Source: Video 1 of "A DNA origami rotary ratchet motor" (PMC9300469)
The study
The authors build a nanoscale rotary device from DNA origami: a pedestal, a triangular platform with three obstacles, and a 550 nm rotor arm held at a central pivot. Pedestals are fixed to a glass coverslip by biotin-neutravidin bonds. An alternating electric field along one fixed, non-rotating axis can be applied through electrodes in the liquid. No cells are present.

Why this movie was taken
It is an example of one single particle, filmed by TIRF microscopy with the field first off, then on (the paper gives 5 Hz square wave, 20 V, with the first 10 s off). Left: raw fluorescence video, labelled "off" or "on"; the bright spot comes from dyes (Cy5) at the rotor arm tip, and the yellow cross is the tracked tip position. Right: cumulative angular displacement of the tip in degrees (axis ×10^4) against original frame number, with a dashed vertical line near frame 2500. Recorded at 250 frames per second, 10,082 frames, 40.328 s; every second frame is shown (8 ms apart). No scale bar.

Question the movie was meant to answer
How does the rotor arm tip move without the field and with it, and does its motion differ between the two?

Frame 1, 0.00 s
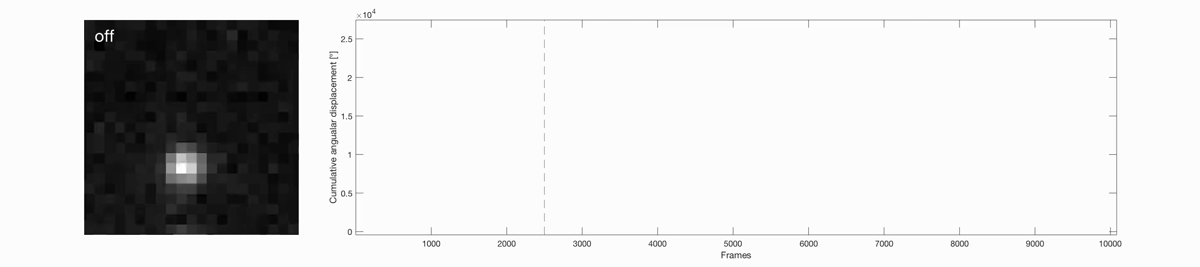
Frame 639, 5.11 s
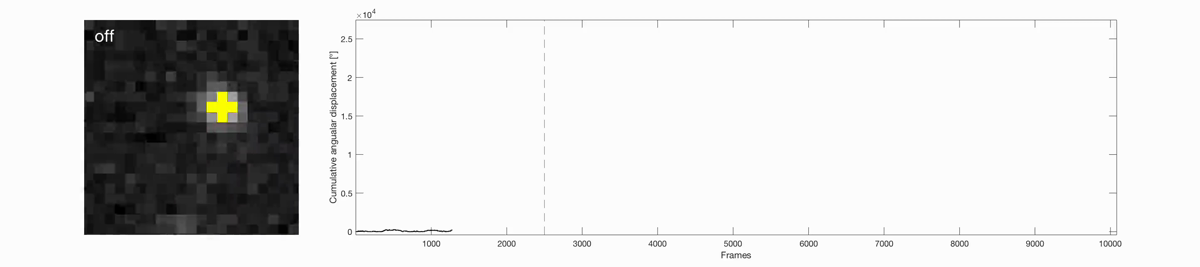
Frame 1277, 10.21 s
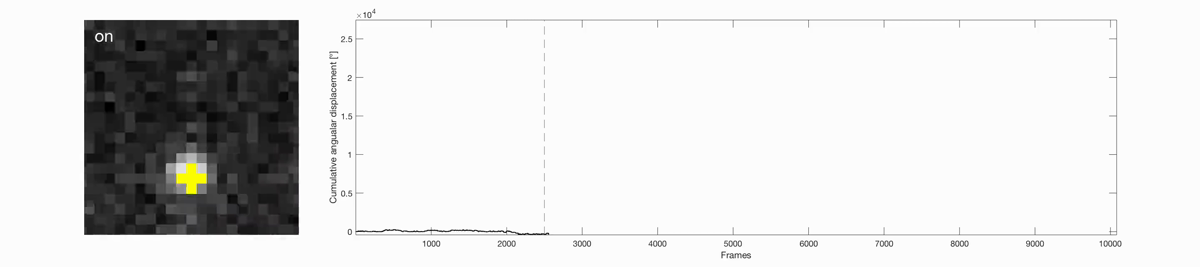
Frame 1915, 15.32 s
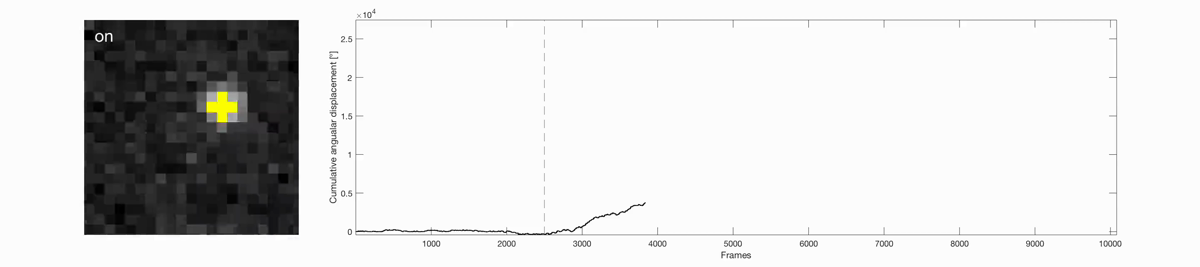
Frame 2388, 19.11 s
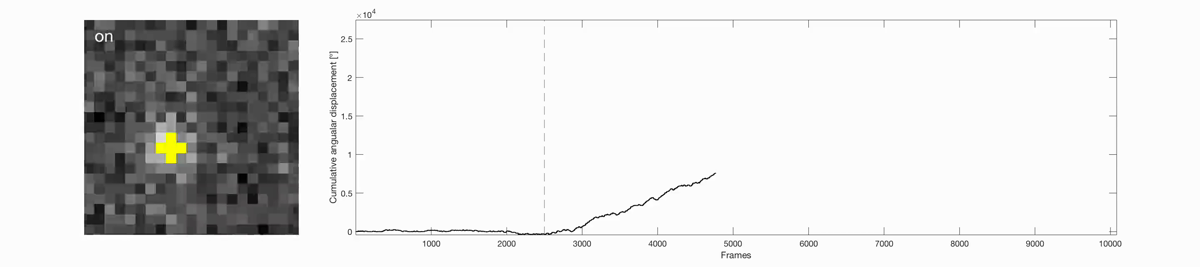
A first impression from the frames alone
The undriven arm goes out and back over one arc; the other arc behaves like the harder barrier that each productive driven turn must cross. With the field off, the crossings raise the cumulative angle by about 200-250° and bring it back to zero, so the arm leaves and returns over the same arc, the one containing the lesser resting angle. The opposite arc was crossed only once undriven, during the backward slide at 8.1-8.7 s, and none of the undriven sheet views catches the tip there. In the driven period each net turn must pass through that avoided arc. Inference: the easy arc allows the outward half-swing, and a cycle is productive or empty depending on whether the return goes over the hard arc or retraces the easy one. This would give a concrete origin for the near all-or-nothing gain per cycle, which the notes left as a guess. There are few undriven crossings and only one particle.

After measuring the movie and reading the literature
Idle motor cycles are stuck, not retraced
When an alternating field drove this DNA rotor, 22 of 23 cycles that gained nothing were ones in which the arm rocked without getting past the next slow point, rather than going out over an easy side and coming back over it as the first reader proposed.

The reader saw the undriven arm go out and back over one side of its circle and proposed that the other side is a hard gate: a driven cycle gains a turn only if the arm returns over that side, and is idle if it retraces the easy one.

What counts against my own reading comes first. The decisive data, the 250 fps trace and long undriven recordings of many motors, are not available; I have 72 ms positions plus a plotted trace, for one particle here, and the usable driven part is 72-74 cycles. Retraces of 8 frames would be found only 35% of the time, though half-cycle ones 99.5%. In Video 8 at 40 V one slow point fails 24 of 33 times and the other 4 of 13, so a single dominant gate can exist.

Undriven, four out-and-back trips over the left side are real, followed by one backward slide over the right. But the slow point on the right was crossed three times, not once, against nine on the left (p=0.15), and the tip is seen on the right in about 10 of 138 frames. None of the three other motors measured repeats the pattern. The authors plot what appears to be this trace in ED Fig. 8.

Driven, the proposed test fails. Folding at 5 Hz recovers the drive. Both slow points are crossed about 39 times forwards and 1-3 times backwards, and fail alike: 15 of 53 and 17 of 54 half-cycles. Of 23 idle cycles, 22 never left their basin and one retraced the easy point. Changing window start and slow-point position gives between 16/19 and 23/23 trapped. The same counting does find the undriven retraces. In Videos 2, 7 and 8 trapped cycles are also the majority at the fitted points, but Video 7 at 40 V falls to 3/7 when they are shifted.

So, as seen, idle cycles in this particle are nearly all failures to pass the next slow point. Cause is untested: that obstacles or bending make the slow points, and that field tilt makes them one-way, is inference from the design.

This is largely expected. Fig. 4 and ED Fig. 2 draw forward passage over alternate arcs, and the nearest paper opened, PMC11066961, says that an arm failing to escape before the next switch has an idle cycle. What remains new is only a count at each slow point in individual obstacle-bearing motors, which I did not find in the passages and figures opened. Whether the right side is truly harder at rest cannot be told from 10 s.

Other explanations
A. Reader's model: easy outward half-swing, then return over the hard arc (gain) or retrace of the easy arc (idle). FOR: undriven imbalance in this particle; one dominant gate in Video 8 at 40 V. AGAINST: 1 of 23 idle cycles crosses L and returns (95% CI 0.1-22%, treating cycles as independent); at most 3 of 19 retrace anything in any variant; L fails as often as R when driven. About 5% as stated.
B. R is higher at rest but the drive evens it out. FOR: 9 v 3 or 9 v 1. AGAINST: p=0.15 at the slow points, serial dependence. About 35%; not testable in 10 s.
C. Static barriers equal, imbalance is chance. FOR: Video 2 balanced; wide spread in ED Fig. 8. About 65%, complement of B.
D. Retraces too short to see. FOR: detection 35% at 8 frames. AGAINST: a retrace between field reversals should dwell about a half-cycle. About 7%.
E. Tracking or plot artefact. AGAINST: cross and trace agree, fold 12 times noise; late drifting frames excluded. Under 3%.

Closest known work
PMC11066961 (Rothfischer et al., Nano Lett 2024; opened by keyword passages): a DNA rotor with two minima; in each half-cycle one barrier is lowered and the other raised, so transitions go the same way, and an arm that does not escape before the next switch 'may undergo an idle cycle'. Same: idle by failed escape. Differs: obstacle-free rotor; in the passages read this is a model, not a count.
PMC9300469 (source, opened): same forward mechanism.
PMC4788491 (not opened; abstract): undriven rotor with dwells at docking sites.
Left as new: only per-slow-point counts and idle-cycle sorting in individual obstacle-bearing motors.

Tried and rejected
First driven fit had 76° residuals; a lag of 4-5 frames fixed it. Rescaling the plot did not remove the late drift, so frames after 6400 were dropped. Frames 2135-2600 of the trace lie under the plot's axis; crosses there show the arm staying in the bottom+left basin. 'Equal gates in all motors' was rejected by Video 8 at 40 V. At 20 V, Videos 7 and 8 show little 5 Hz basin alternation (contrast 0.05-0.18) and Video 7 at 40 V has 70° residuals, so they are weak evidence. Slow points were set after seeing the data, hence the ±20° shifts. A half-turn step per cycle depends on where the window starts (19-30 of 72), so I no longer stress it.

